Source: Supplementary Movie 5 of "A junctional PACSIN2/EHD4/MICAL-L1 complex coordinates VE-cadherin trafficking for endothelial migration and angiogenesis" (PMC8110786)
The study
The authors study how endothelial cells migrate together and form vessel sprouts, using cultured primary human umbilical vein endothelial cells (HUVECs) and mouse retinas. They test the roles of the membrane-curvature-sensing protein PACSIN2 and the trafficking protein EHD4, with attention to VE-cadherin-based cell-cell junctions between leader and follower cells.

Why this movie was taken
It compares junctions in control and EHD4-depleted HUVEC monolayers after a scratch wound was made to trigger collective migration. Left panel: shControl (non-targeting shRNA). Right panel: shEHD4 (a mix of two EHD4 shRNAs, according to the matching figure). The greyscale signal is VE-cadherin, live-labelled with a non-blocking Alexa Fluor 647 antibody against its extracellular part; the antibody was added 10-15 min before imaging and kept in the medium. The dark area along the bottom is probably the scratch, but it is not labelled. Widefield, 60x oil objective, one frame every 30 s for 55 min; printed clock 00:00:00 to 00:55:00 h. No scale bar is visible in the frames shown.

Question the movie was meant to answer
Does depleting EHD4 alter how VE-cadherin junctions between neighbouring cells behave over time during migration after a scratch, and if so, how?

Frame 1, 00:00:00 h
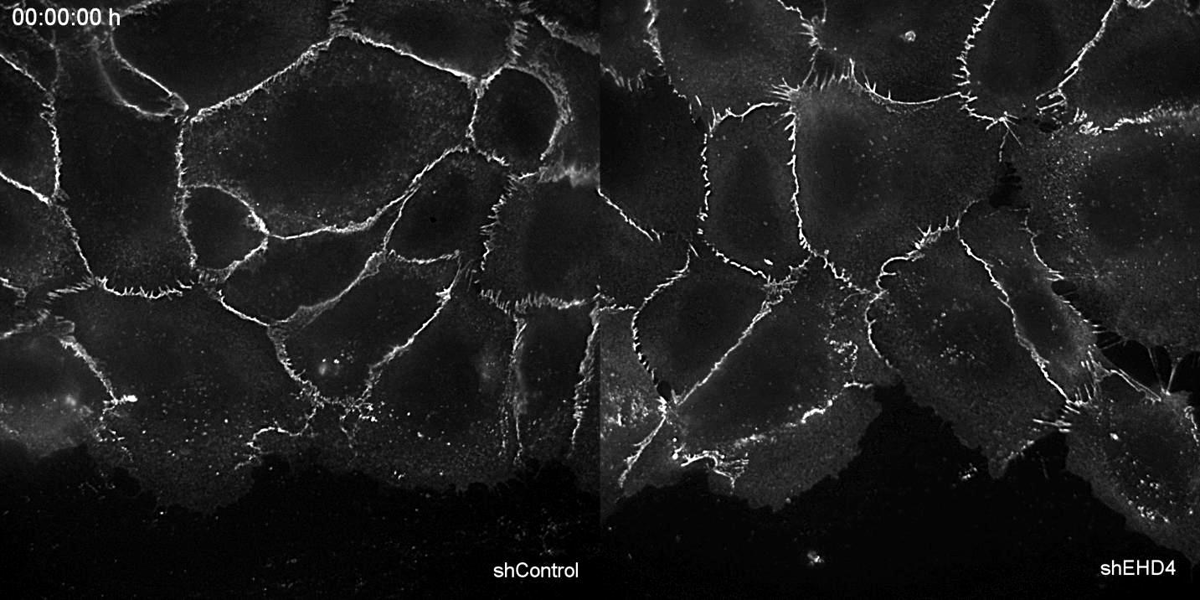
These endothelial cells form a sheet held together by VE-cadherin, which binds its counterpart on the neighbouring cell and connects through catenins to actin. As cells crawl into a scratch, leaders pull on followers, so each junction must bear tension while it is continually dismantled and rebuilt. From other work, actin bundles pulling end-on produce serrated focal adherens junctions; when one cell pulls harder, the junction moves toward it and PACSIN2 gathers at the trailing end on the other side, where it restrains VE-cadherin internalisation (PMC4947187). EHD4 is a membrane-remodelling trafficking ATPase (PMC9741607), and the experiment asks whether such unevenly pulled junctions can still turn over and hold without it.

Both monolayers begin with VE-cadherin outlining nearly every cell, and the front cells border the probable scratch with broad, junction-free edges. Control cells carry several junction types at once: smooth linear contacts, wider meshlike bands where neighbours probably overlap, and comb-like borders whose teeth suggest perpendicular pulling. EHD4-depleted cells also keep long continuous contacts, but many are finely toothed, and dark gaps already separate some cells near the right side, one spanned by thin VE-cadherin-positive strands that look like tethers between separating neighbours. Puncta in front cells of both panels may be internalised VE-cadherin or surface clusters. One field per condition at one moment cannot establish an EHD4 effect; the behaviour over time must.

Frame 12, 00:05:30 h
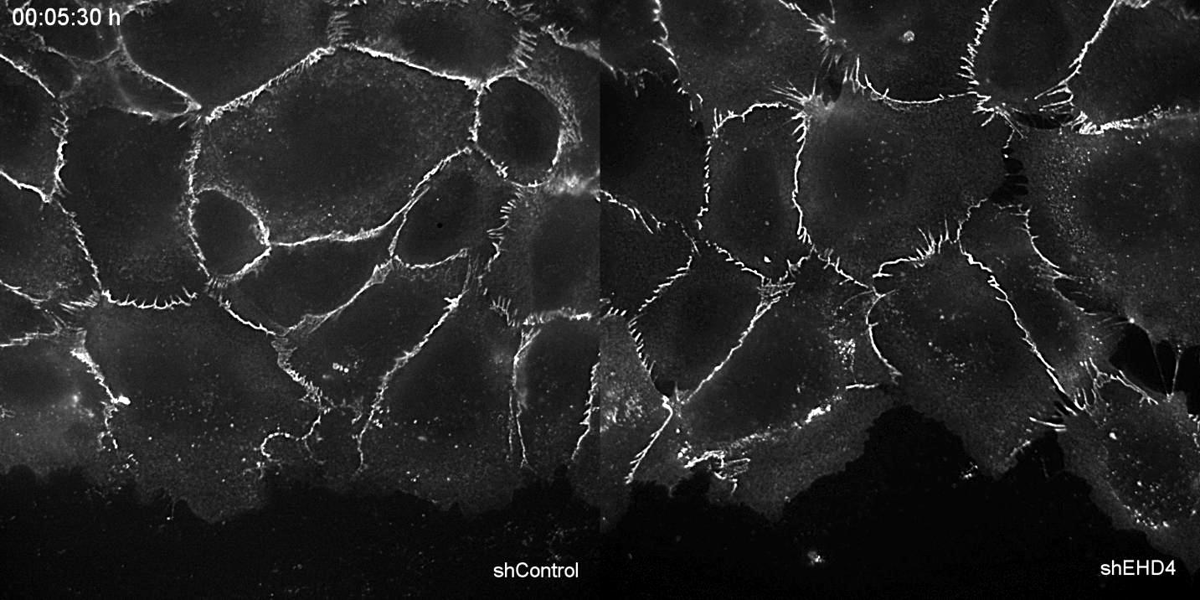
The EHD4-depleted sheet is losing adhesion locally where several cells meet, while control cells remodel their contacts without visibly parting. Along several depleted borders the VE-cadherin teeth lengthen, and at one upper vertex they stretch over the first minutes before the dim pocket among them darkens by 5:30; it is still brighter than bare substrate, so thin membrane may remain there. True openings grow too: the gap near the right side gains roughly 30% in visible area, still crossed by thin tethers, and the slit above it widens. This order fits pulling by perpendicular actin bundles outpacing junction repair, probably because VE-cadherin is not stabilised or resupplied fast enough; contractility could also be higher, and this label cannot separate the two.

Control cells also have comb-like borders, and one becomes patchier toward its lower corner, yet no comparable gap opens. Between two control front cells, VE-cadherin now traces a more continuous line toward the free edge, suggesting new contact forming as the leaders spread slightly together; the control label and bare area brighten together at this moment, so small gains in brightness are not evidence of recruitment. Five minutes in single fields is suggestive only.

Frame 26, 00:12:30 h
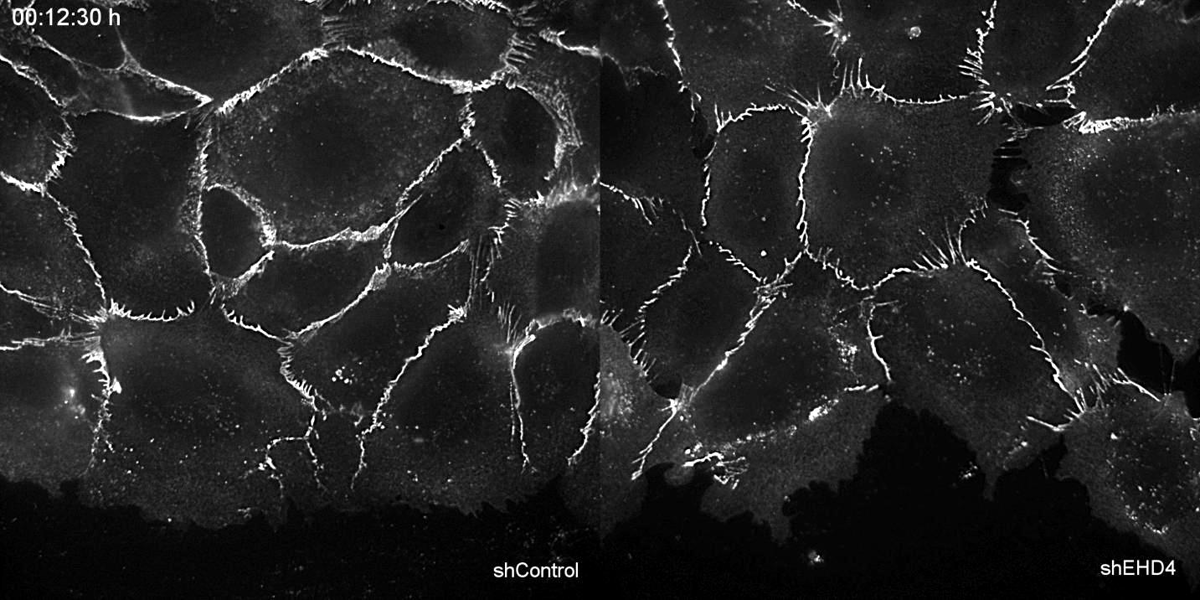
Control cells are reshaping their junctions under load without separating. Several borders that were smooth lines at 5:30 become toothed or broaden gradually into meshlike bands, including those around the large central cell, while the small cell against its side narrows and gains a wide band along its lower border. In other endothelial cultures, lamellipodia that slide over a neighbour leave such VE-cadherin plaques as new adhesion sites (PMC5738342), and teeth reflect actomyosin pulling across the contact. Serration alone does not distinguish the two conditions.

EHD4-depleted cells show a mixture of failure and repair. The gap beside their large central cell widens and lengthens, and a slit darkens farther down the same border, leaving separated, comb-like cell edges. The lowest gap is no smaller and keeps its two long tethers, although neighbouring lamellae begin to bulge into it. By contrast, the pocket at the upper vertex closes by about 9:00 and a thin, wavy VE-cadherin line now crosses the spot, so depletion has not abolished resealing with new contact. Beside it, and at the vertex below the large central cell, VE-cadherin teeth fan out and lengthen, at the lower vertex to about twice their 5:30 length, which marks strong, uneven pulling.

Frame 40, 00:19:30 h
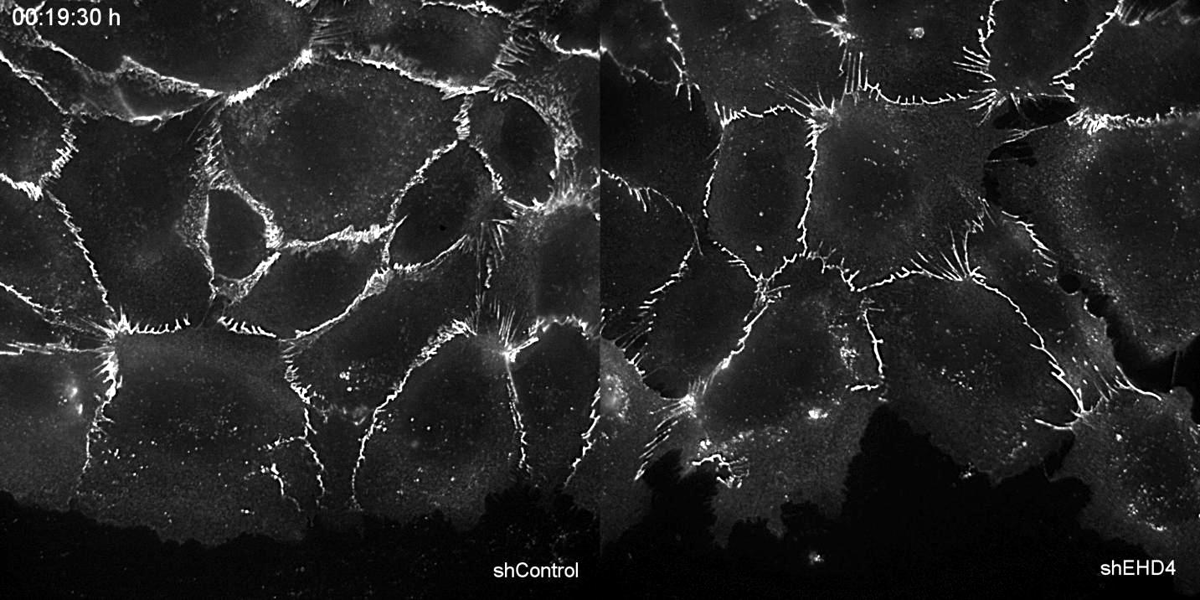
The EHD4-depleted cells are shifting and partly closing some gaps by spreading, but they are not yet rebuilding continuous junctions there. The large cell on the right pushes a broad lamella into the lowest opening, which shrinks by about a third into a longer, narrower channel reaching farther up the border; the gap beside the large central cell is partly filled but still crossed by tethers, while the slit above it keeps widening. No continuous VE-cadherin line marks the advancing edge, so protrusion is probably outrunning formation of stable adhesion. At the scratch, the left front cell's junction toward the free edge, a solid line at 12:30, is drawn out into slanted, parallel teeth, and the nearby border between overlapping front cells fades to scattered puncta. That is local junction disassembly, although internalisation cannot be told from dispersal. The dark spot at a lower-left vertex flattens along the left front cell's rear edge but does not reseal.

Control cells remodel just as actively but remain joined. Left of the large central cell, the upper contact loosens into long, slanted VE-cadherin strands and the band beside the small cell widens, without a visible hole. That fits overlapping membranes keeping contact while the cells shift.

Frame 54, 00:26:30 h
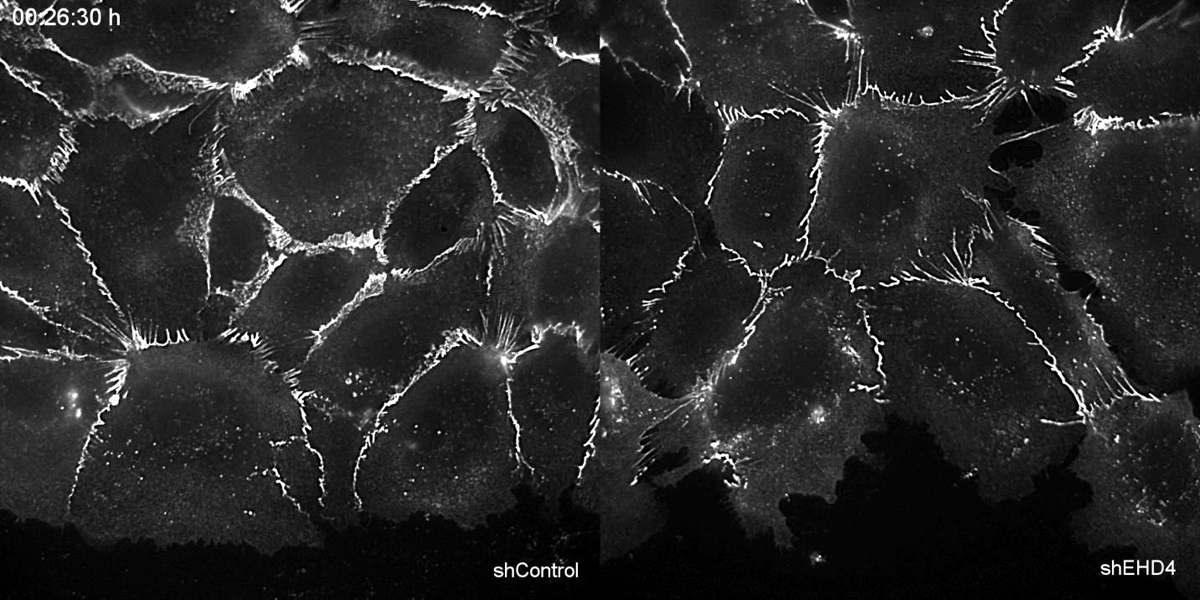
The EHD4-depleted cells are still trading gaps rather than restoring the contact. The large right-hand cell's lamella now covers about four-fifths of the lowest opening, but the partly filled gap beside the large central cell reopens into rounder holes spanned by fewer, longer tethers, and the contact above it thins into radiating teeth. Protrusion therefore covers bare substrate without producing a persistent VE-cadherin seam, and continued tension probably reopens weakly adhesive overlaps. The fans of teeth seen at two vertices at 12:30 are still there and somewhat longer, so these pulled contacts are neither dismantled nor smoothed. One front cell also withdraws part of its lamella beside the deep notch, so its leading edge is not steadily advancing.

Control cells bear visible tension too: the front cell's rear border develops longer teeth, especially at its left corner and down its right side, while its left junction extends more continuously toward the free edge, and a fan of similar teeth persists at the vertex between two front cells farther right. The meshlike band beside the small cell persists. A small dark patch at the vertex below that cell could be a tiny gap or thin membrane, so control adhesion may not be perfectly sealed, but no comparably long separation develops.

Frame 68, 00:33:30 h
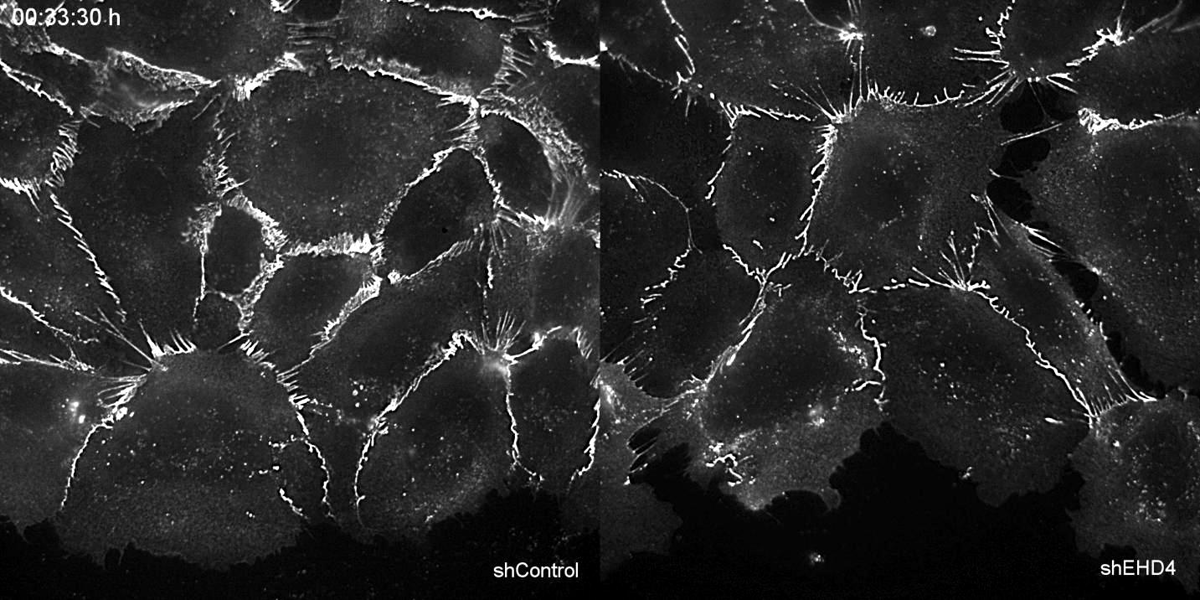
Control follower cells are keeping contact with a front cell that is moving away from them. This front cell shifts slightly toward the scratch, advancing its free edge while its rear border is drawn the same way, and the teeth there become sparser and more stretched. The dark patch behind it enlarges gradually into a rounded area with a faint VE-cadherin rim. Its grey, speckled surface makes thin membrane more likely than the tiny gap I suggested earlier. The large central cell's meshlike lower border also sharpens into teeth, probably as overlap gives way to perpendicular pulling, yet its contact persists.

The EHD4-depleted cells still have not resealed their long separation. The upper holes stay open with few tethers, and the channel below widens in its upper part, so the right-hand lamella's earlier gain is not maintained. At the upper vertex the long teeth stretch further and a small, dim pocket reappears where the cells had resealed, so even the contact marked by a VE-cadherin line is not durable. A gap among the left front cell's teeth enlarges as they part. Persistent pulling with teeth that lengthen rather than turn over fits poor junction renewal, but excess contractility remains possible.

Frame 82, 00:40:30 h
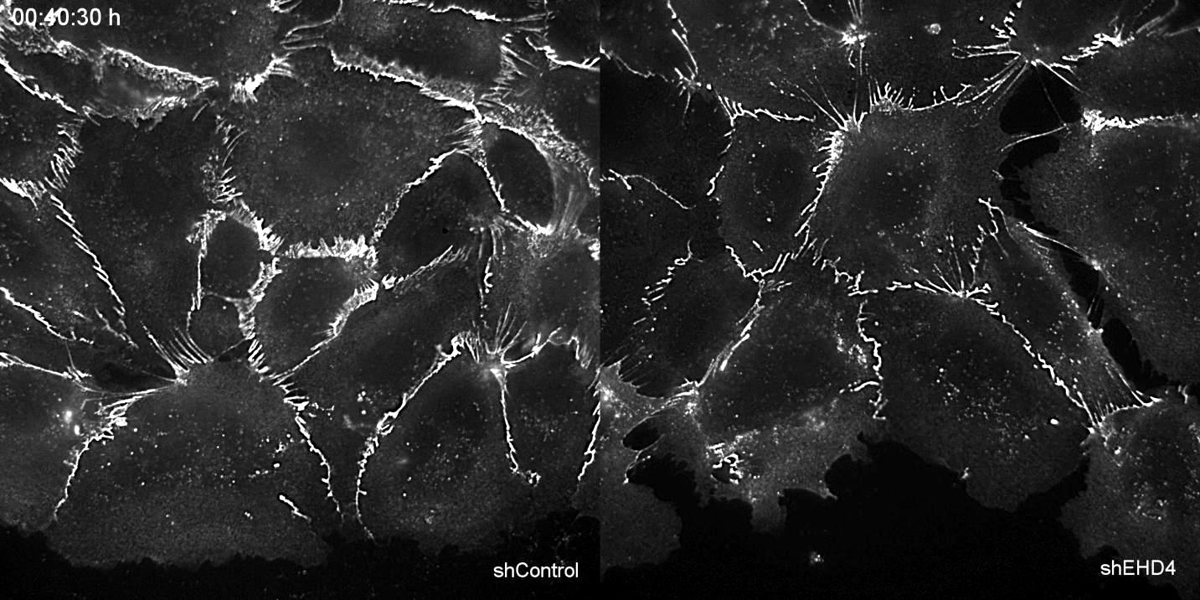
Control cells are now reaching the limit of their hold: the junction at the front cell's left rear corner is yielding as the cell keeps advancing toward the scratch. The corner is drawn forward and inward, its VE-cadherin teeth lengthen into slanted strands, and a dark pocket opens progressively among them. It is probably a true gap, though thin membrane is possible, so my statements that control cells stay joined need qualifying. The strands still bridge the pocket's sides, and neighbouring contacts hold.

EHD4-depleted cells keep their much longer separation. The uppermost hole grows by about half beneath a vertex of stretched, converging strands, and the lowest opening doubles as the right-hand lamella draws back, still without a VE-cadherin seam along its edges. Between two follower cells on the left, a thin linear contact fragments and partly fades without a visible hole. Beside the left front cell, the gaps among the teeth merge into one larger oval; lamella and a VE-cadherin strand close it off from the scratch, but do not fill it. Gap opening therefore is not unique to depletion; the more persuasive difference is extent and persistence.

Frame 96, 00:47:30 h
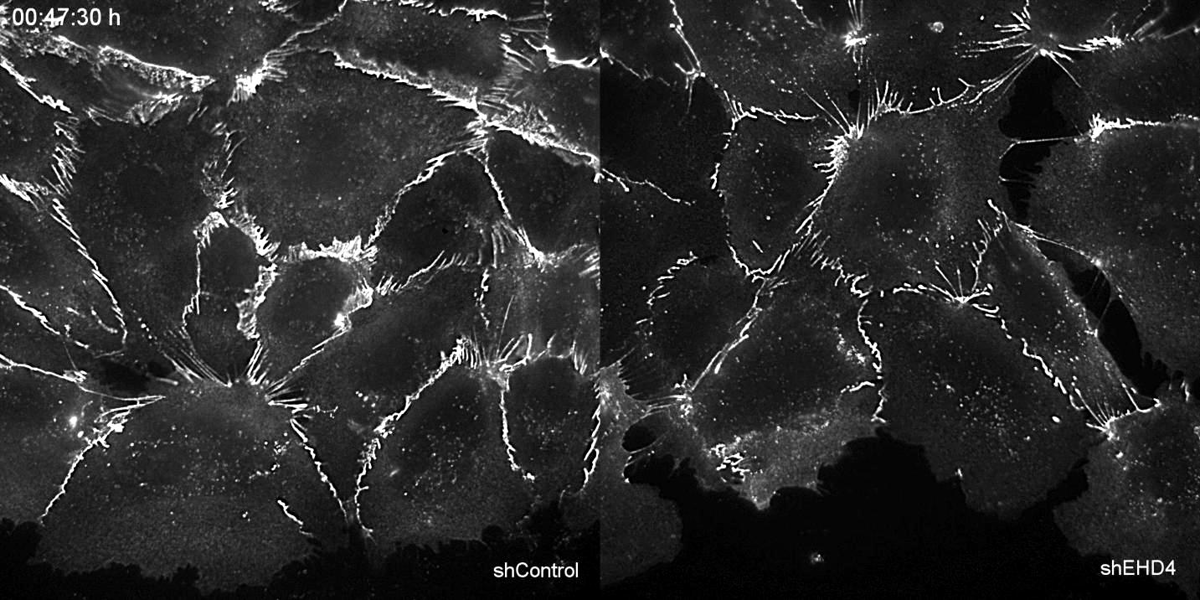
Control cells show that a contact can lose overlap quickly without opening a lasting gap. At the far right of the control sheet, a streaked, VE-cadherin-positive sheet beside an oval cell withdraws mostly within 30 seconds, between 43:00 and 43:30, while the borders around that cell persist. This was probably overlapping membrane under tension suddenly releasing; the exposed area is grey and speckled, so it is more likely cell surface than bare substrate. Behind the left front cell, the faint rim crossing beneath the small follower fades and that follower appears drawn toward the leader, with long teeth still connecting both rear corners. The neighbouring dark pocket remains open, so control repair is also incomplete.

In EHD4-depleted cells, spreading lamella extends the covered stretch that already separated the upper and lower openings. Only a strand drawn from older VE-cadherin teeth borders this cover; no new continuous seam forms. The lowest opening meanwhile broadens by about half and has few internal tethers, and the oval gap beside the left front cell stays open. At the upper vertex the fan of teeth is longer than at 40:30 and has still not been dismantled. Cell spreading therefore covers space, but adhesion does not visibly consolidate behind it.

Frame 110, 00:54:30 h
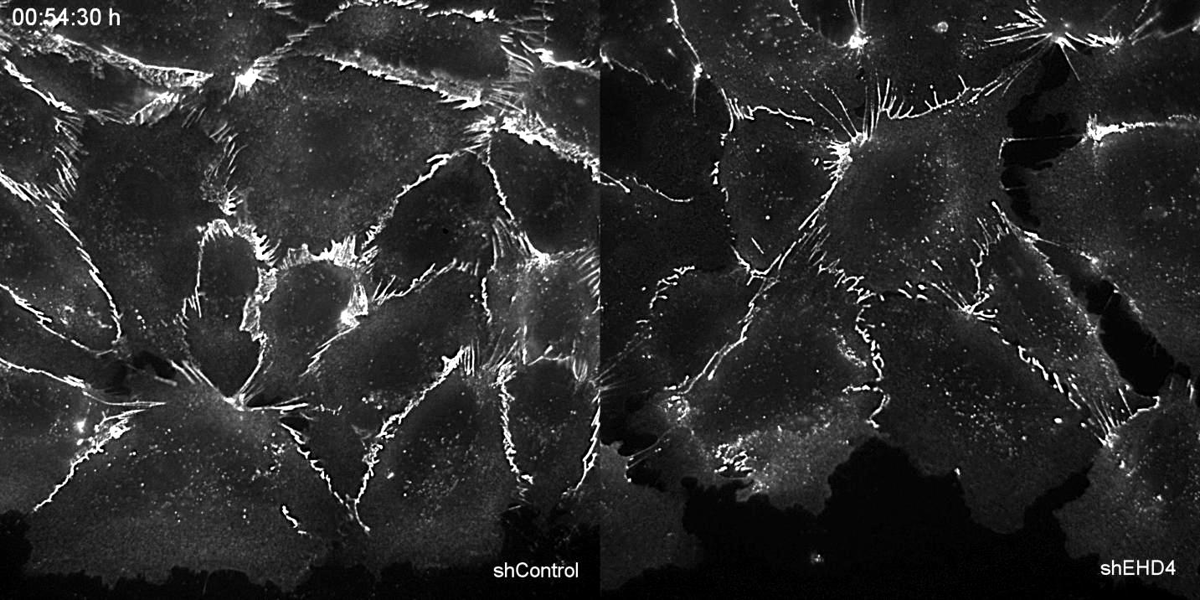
Control cells are gathering the load of the advancing front cell into a few strong attachments, while EHD4-depleted cells keep losing contacts they had covered. Behind the control leader, the teeth at the small follower's tip converge into a compact VE-cadherin-rich point as the rear border is drawn farther toward the scratch, and the long teeth beside it shorten. The pocket on one side shrinks, but a smaller dark wedge appears on the other, so repair and yielding continue together. Between two front cells farther right, the junction becomes more densely toothed and persists even as a notch deepens at its free end, showing that front-edge retraction need not unzip the contact.

In the depleted sheet, the left front cell pulls its spiked lamella off its neighbour, mostly after about 51 min, and the oval gap, which had never closed, opens out behind it. Lamella narrows the uppermost opening, yet the lowest one widens until it exceeds its size at the start, and a follower border breaks into short strands. The fan at the upper vertex is still intact and now roughly twice as long as at 5:30. This supports faulty junction turnover rather than failed spreading, though single fields cannot exclude excess contractility.

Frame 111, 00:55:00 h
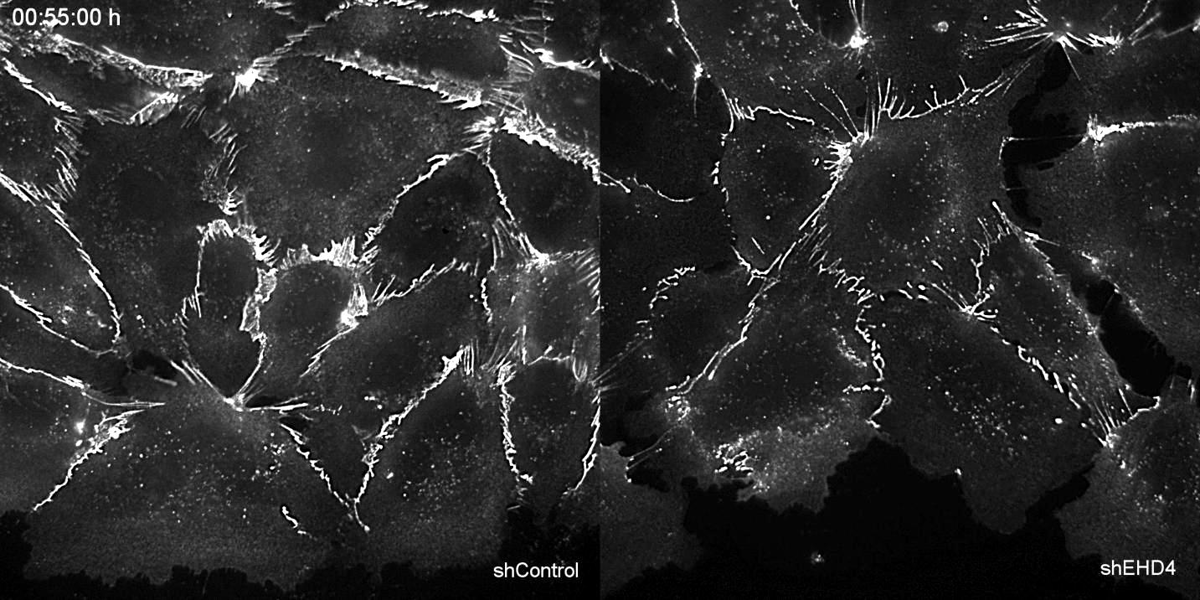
Neither sheet visibly reorganises its junctions in these last 30 seconds: control teeth and meshlike bands keep their arrangement, and both EHD4-depleted openings remain. VE-cadherin contacts therefore hold their shape from one frame to the next, and the remodelling seen earlier mostly builds up over minutes, apart from occasional abrupt releases.

The recording ends with control cells still largely connected despite small openings behind the leader, whereas depleted cells retain a long separation that spreading lamellae repeatedly covered without leaving a continuous VE-cadherin seam, and a fan of teeth that has lengthened for most of the hour without being dismantled. This fits a role for EHD4 in turning over unevenly pulled junctions and keeping contacts durable, probably through VE-cadherin trafficking or membrane remodelling, but the label shows neither process directly. Long teeth also lasted tens of minutes in control cells, the largest gap was already present at the start, and one field per condition cannot exclude local differences in density or contractility.

